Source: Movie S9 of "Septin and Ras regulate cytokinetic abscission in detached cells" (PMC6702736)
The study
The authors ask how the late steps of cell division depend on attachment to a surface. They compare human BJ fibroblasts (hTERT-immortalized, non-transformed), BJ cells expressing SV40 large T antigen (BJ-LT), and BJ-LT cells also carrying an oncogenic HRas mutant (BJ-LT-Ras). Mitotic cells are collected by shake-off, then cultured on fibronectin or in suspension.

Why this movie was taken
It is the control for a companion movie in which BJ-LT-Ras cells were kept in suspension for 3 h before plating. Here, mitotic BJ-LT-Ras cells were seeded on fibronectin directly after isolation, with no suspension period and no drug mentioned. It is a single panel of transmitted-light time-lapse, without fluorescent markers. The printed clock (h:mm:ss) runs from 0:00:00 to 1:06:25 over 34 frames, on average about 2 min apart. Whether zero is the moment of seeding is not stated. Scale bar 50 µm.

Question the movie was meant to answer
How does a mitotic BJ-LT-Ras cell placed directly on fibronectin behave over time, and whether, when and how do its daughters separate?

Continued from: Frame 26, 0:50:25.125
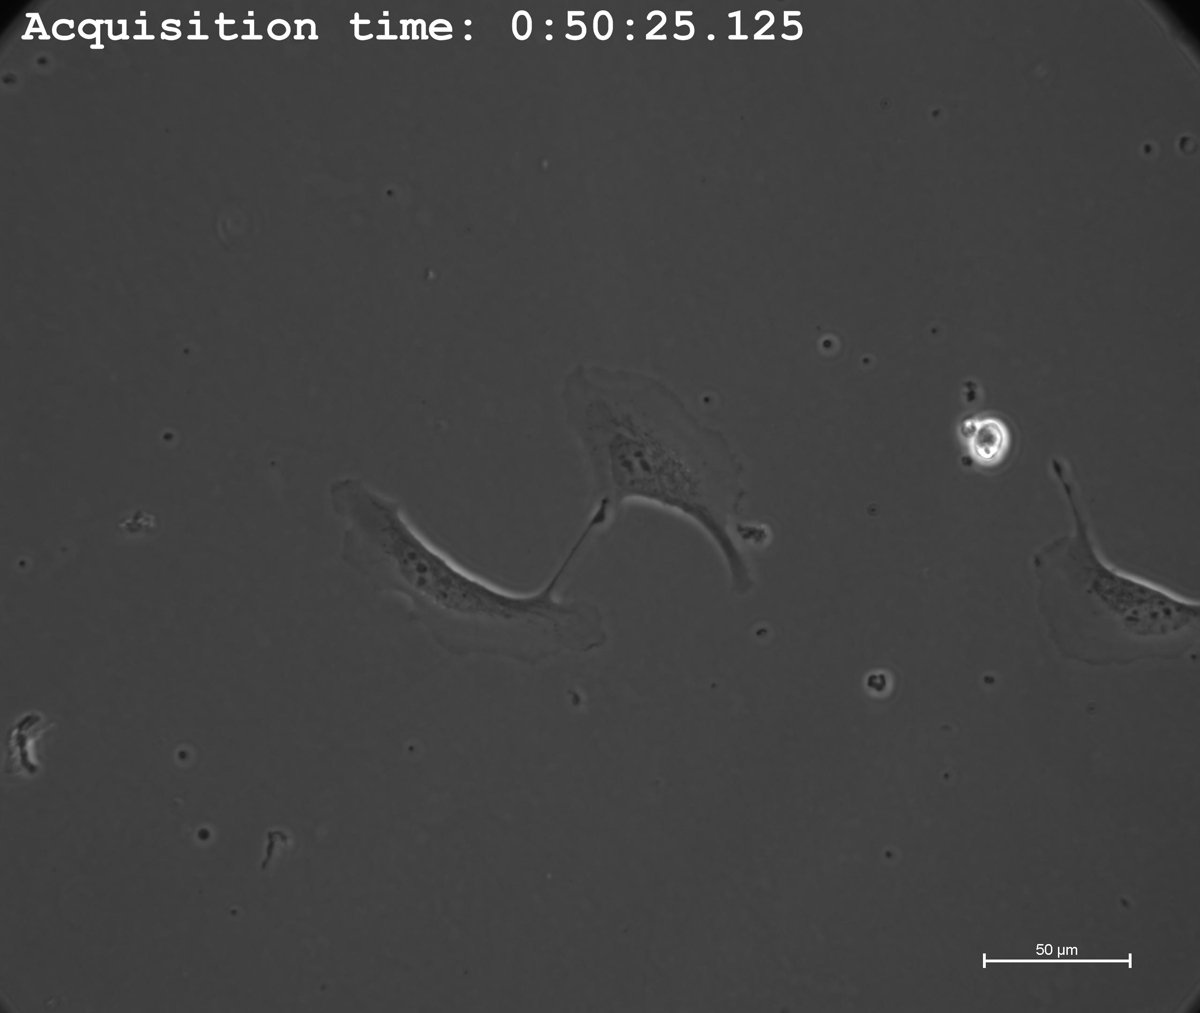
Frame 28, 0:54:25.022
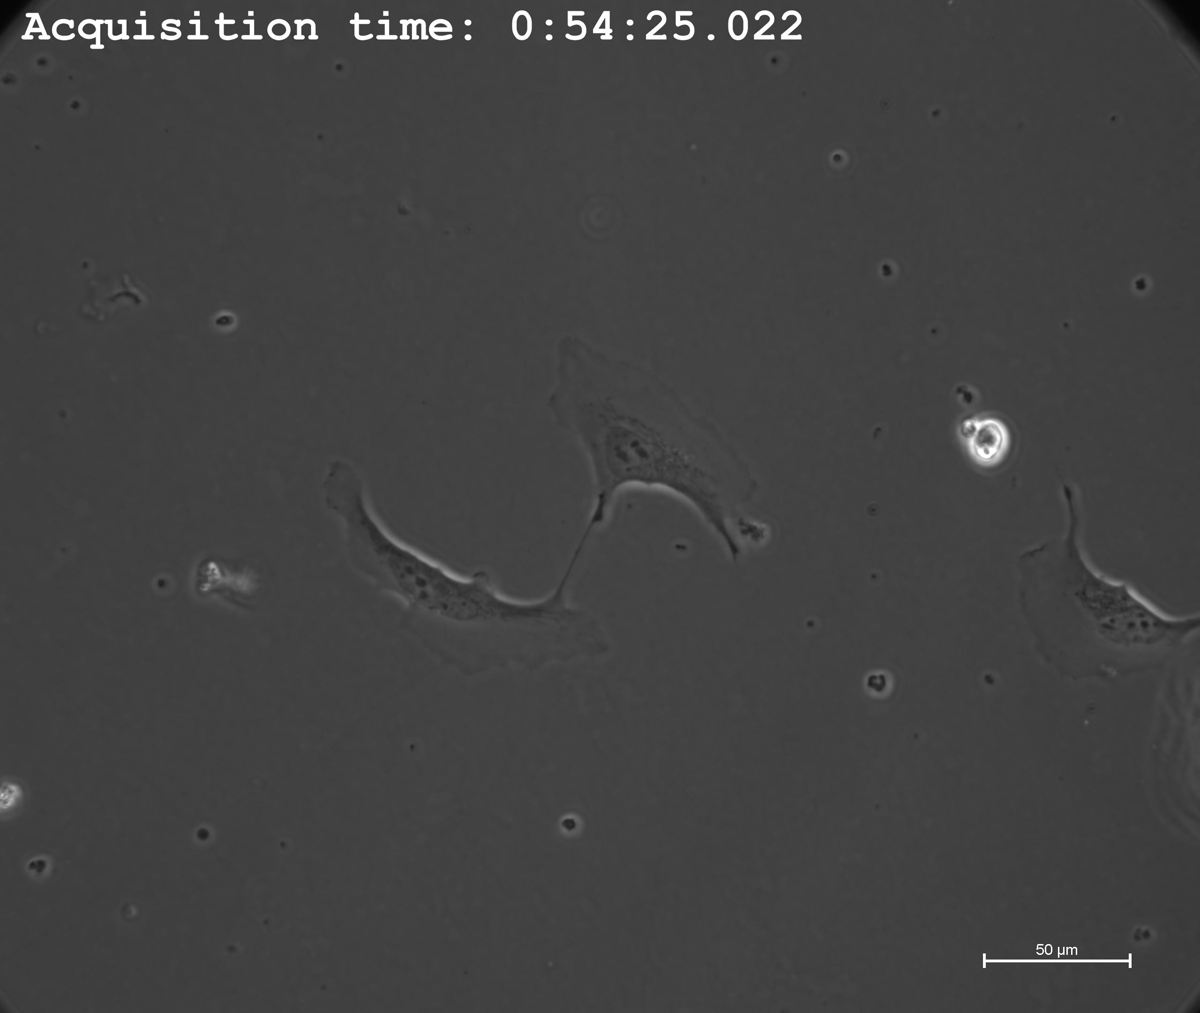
The daughters keep migrating while still tethered, but their movement is no longer stretching the link. The thread stays straight and about 40 µm edge to edge; its attachment on the initially smaller daughter slid roughly 5 µm, probably carried by local reshaping of that flank, so the thread swung rather than lengthened. It still looks continuous, with no evident abscission. The larger daughter's facing edge withdrew about 5 µm while the dark bead and swelling barely moved, so they now stand out on a short taper, as a midbody-containing bridge could, although their identity remains uncertain.

The larger daughter is committing to its new front: its upper lamella advanced about 10 µm, and its tail thinned and shortened by a similar amount, mostly in the last two minutes. Actin-driven protrusion coupled to adhesion release and myosin II contraction at the tail would probably produce this. The smaller daughter extended its far tip about 6 µm and raised a small bleb or ruffle on its taut rear.

The adherent neighbour shows the same front-and-tail movement; the budded cell remains unspread.

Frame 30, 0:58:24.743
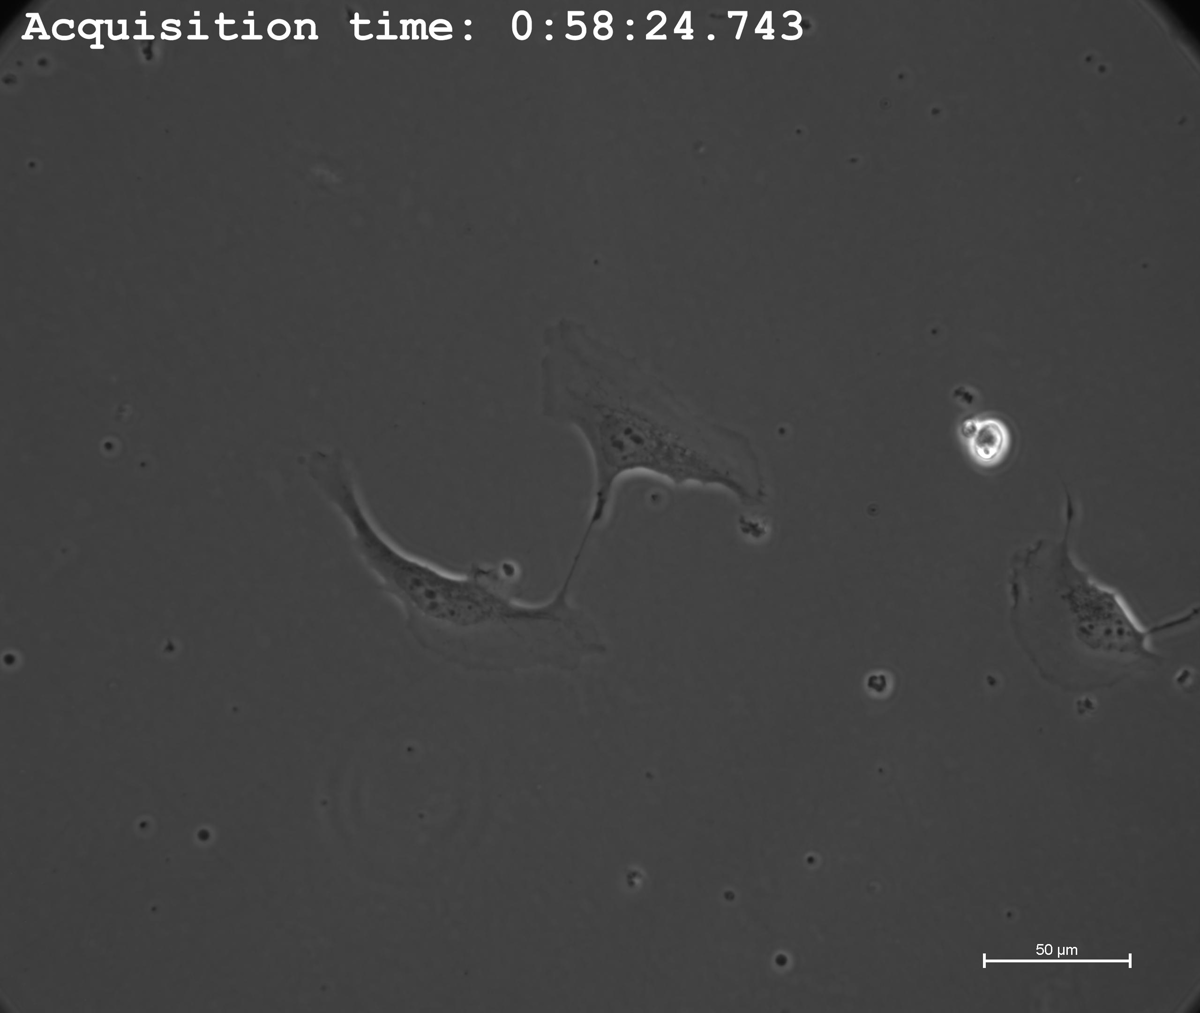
The initially larger daughter has let go at its rear, yet the bridge still holds. Its narrow tail snapped back about 14 µm in the first two minutes, much faster than its front advanced. It left a blunt end that then formed a small lamella, while the leading lamella gained about 5 µm. Tail adhesions probably failed under myosin II tension, freeing the cell to flatten its concave rear, which is now scalloped.

Its facing edge withdrew about 5 µm while the swelling stayed put, so the taper above the swelling lengthened. The thread beyond it kept its length and angle and still looks continuous, so abscission is not evident. A tail release that barely disturbs the bridge suggests other adhesions carry most of the load.

The smaller daughter narrowed its arm as its outer flank retracted, and its far tip extended about 6-7 µm, away from the thread. The small ruffle on its taut rear persists.

The neighbour's rear withdrew onto a thin strand leading out of view, either a retraction tail or a bridge to an unseen sister. The budded cell remains unspread.

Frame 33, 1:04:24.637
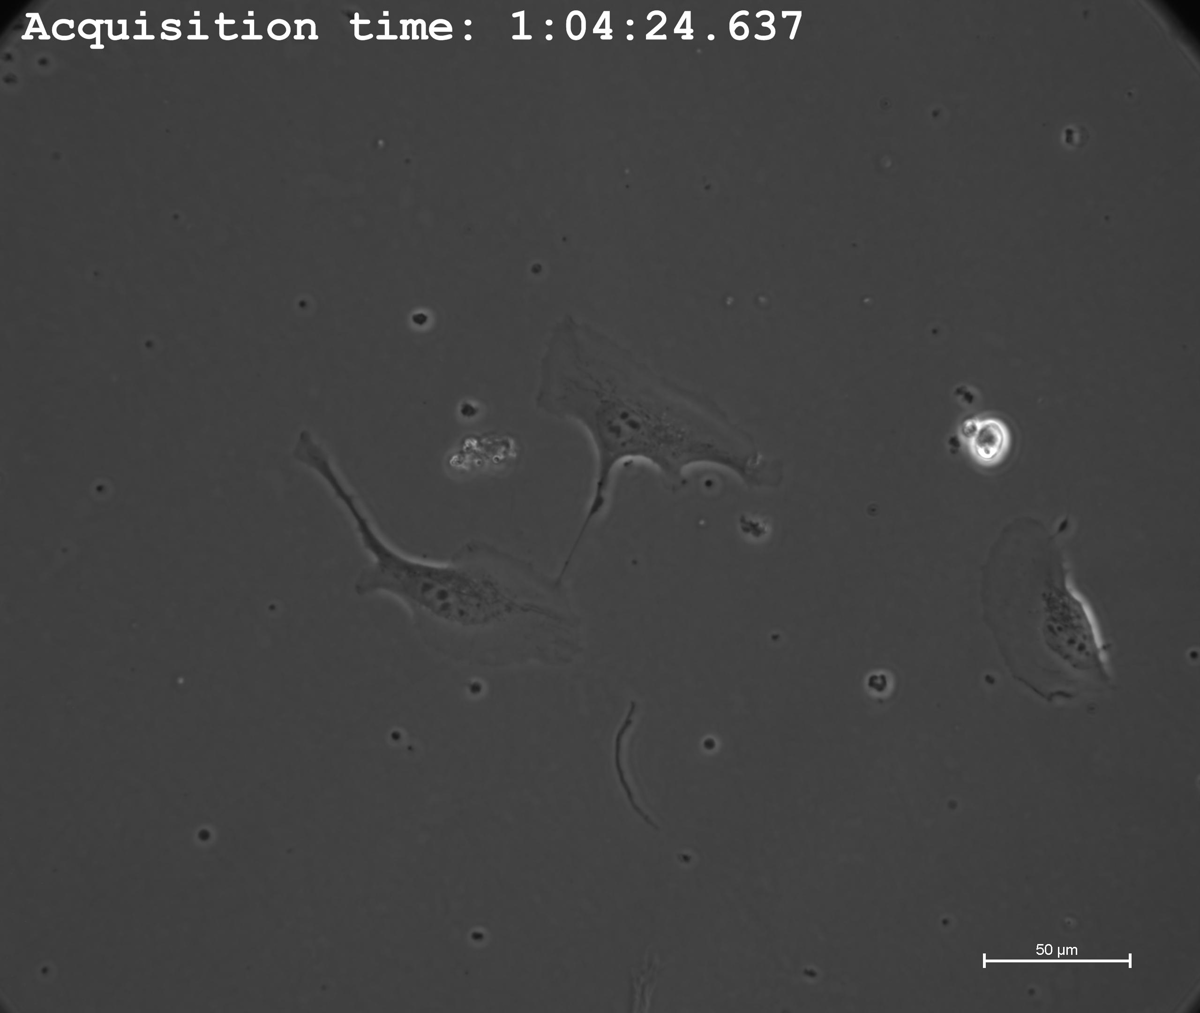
The initially smaller daughter has begun protruding back along its link to its sister. The small bleb or ruffle noted earlier on its taut rear was probably the start of this protrusion, since it has grown steadily into a broad lamella that replaced the concave margin beside the thread. Actin assembly there has probably outcompeted myosin II tension. The lamella tip beyond the thread's attachment drew in about 7 µm, while the far arm thinned and extended by a similar amount.

The stalk that anchored the thread has flattened away, so the thread now ends at the new lamella's edge, its visible span a few µm shorter. It stays nearly straight, without recoil, which favours a maintained attachment, but a cut at this faint end cannot be excluded. A tiny bead on the thread moved farther from the swelling, from about 15 to 20 µm, toward the smaller daughter; it may be a varicosity travelling along the thread, or the thread may be lengthening beside the swelling. The larger daughter regrew its blunt end by about 6 µm; its swelling barely moved.

The neighbour's rear strand showed a free end within two minutes, then was mostly drawn in as the front advanced about 9 µm. That fits a released retraction tail or a broken bridge; no sister is visible to decide. The budded cell remains unspread.

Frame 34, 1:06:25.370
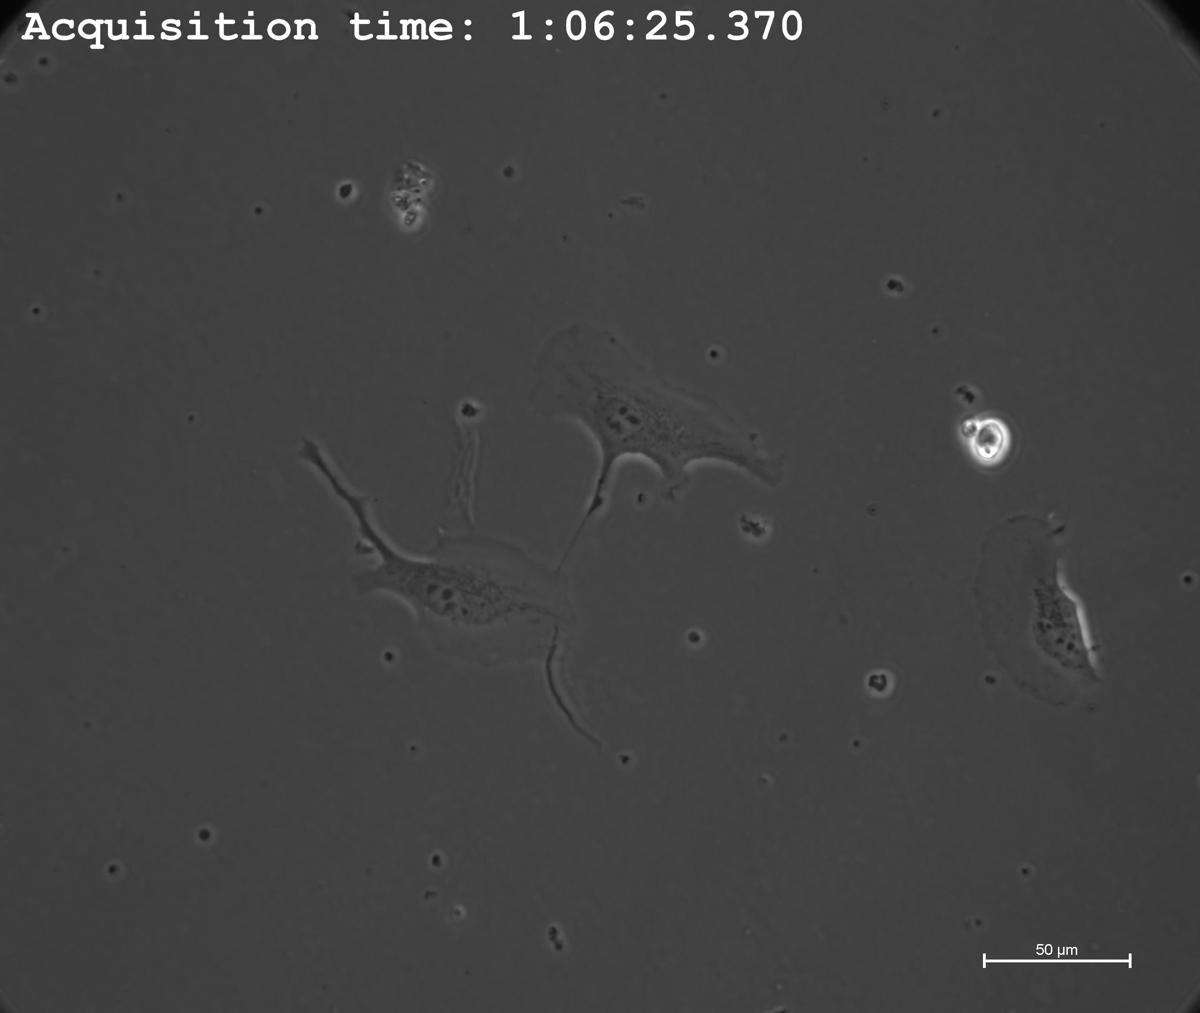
The initially smaller daughter keeps spreading toward its sister along their link, so the link's exposed part is probably shortening because it is being overrun rather than because it has been cut. The new lamella advanced about 4-5 µm along the thread and widened toward the far arm, while the swelling near the larger daughter barely moved. The thread remains straight and unbroken up to the lamella's edge, with no recoil or curl. Actin assembly is probably still outcompeting contraction on this flank, as the far arm thins and its paddle narrows.

The larger daughter's front crept about 3-4 µm and its margin rounded, while its regrown blunt end narrowed, consistent with renewed polarization. The neighbour advanced about 3 µm as its rear followed, leaving at most a stub of its trailing strand. The curved filament now against the smaller daughter drifted in and is not a new process.

By the end, both sisters are spread and motile, yet no abscission is evident; a cut hidden at the thread's faint end remains possible. The budded cell never spread.

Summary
BJ-LT-Ras cells on fibronectin carry cytokinesis forward while spreading and crawling, but this pair does not visibly finish. At 0:00 the central pair, probably sisters, already met at a narrow, nearly closed furrow with faint skirts of lamella. By 0:02-0:04 both flattened, as expected of integrin-driven actin assembly. Through 0:12 their facing edges drew back into concave rears, probably by myosin II contraction, and broad lamellae faced away from the partner. A dark bar, the best midbody candidate, sat in the neck from about 0:08. The link lengthened slightly by 0:24, became a distinct tether of 20-25 µm by 0:40 and reached a straight thread of about 40 µm by 0:50. Part of that thread is probably drawn-out cytoplasm and cortex; the bar stayed beside the initially larger sister, with a swelling just beyond it from 0:38-0:40. Polarity changed from 0:32, when the larger sister began a lamella on its rear; its later tail released by 0:56, and the smaller sister extended a lamella along the thread by 1:04-1:06.

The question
The movie answers this partly. Directly plated cells can adhere, respread and become migratory within minutes: the central sisters were spreading at 0:02 and polarized by 0:12. They also convert a furrow into a long, thin link, as frames 0:28, 0:40 and 0:50 show. Separation was not seen: at 1:06:25 a straight thread still runs from the swelling to the smaller sister's lamella, though a cut hidden at its faint end is possible. In the study's Movie S2, also BJ-LT-Ras on fibronectin, a similar thread is present at 2:10 and gone at 2:15, its ends drawn in, so a break can be conspicuous and this recording may simply end too early. In the companion movie after 3 h in suspension, the sisters part by 0:26 with no comparable thread, so the long thread is what sets this control apart. When and how abscission occurs here stays open. Furrow ingression was mostly over at the start, and only one pair was followed. The budded cell stayed round, so not every cell spread.

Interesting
1. The bar and swelling stayed beside the initially larger sister while the link thinned mainly toward the other. This could mean a midbody held off-centre and a biased cut site, or, for the swelling, simply trapped cytoplasm. The asymmetry is clear; the identities are uncertain. Live tubulin, CEP55 and CHMP4B imaging would decide.

2. After about 0:54 the smaller sister protruded back along the thread. Bridge tension may have fallen, or polarity may have been reset independently of it. This matters because traction on the bridge has been reported both to promote and to delay abscission [PMC5823655]. The protrusion is clear; its cause is a guess. Laser-cutting the thread, with traction-force and actin imaging, would test whether recoil or renewed outward migration follows.

3. From about 0:16 in the larger sister, and by 0:24 in both, clusters of dark bodies resembling nucleoli appear, and by 0:44-0:50 a nuclear outline surrounds them in the larger one. Nuclei were therefore probably rebuilt, and early G1 may have begun, long before any separation. I am fairly confident, because the bodies persist within that outline. Fibrillarin and lamin markers with a cell-cycle reporter would test this.

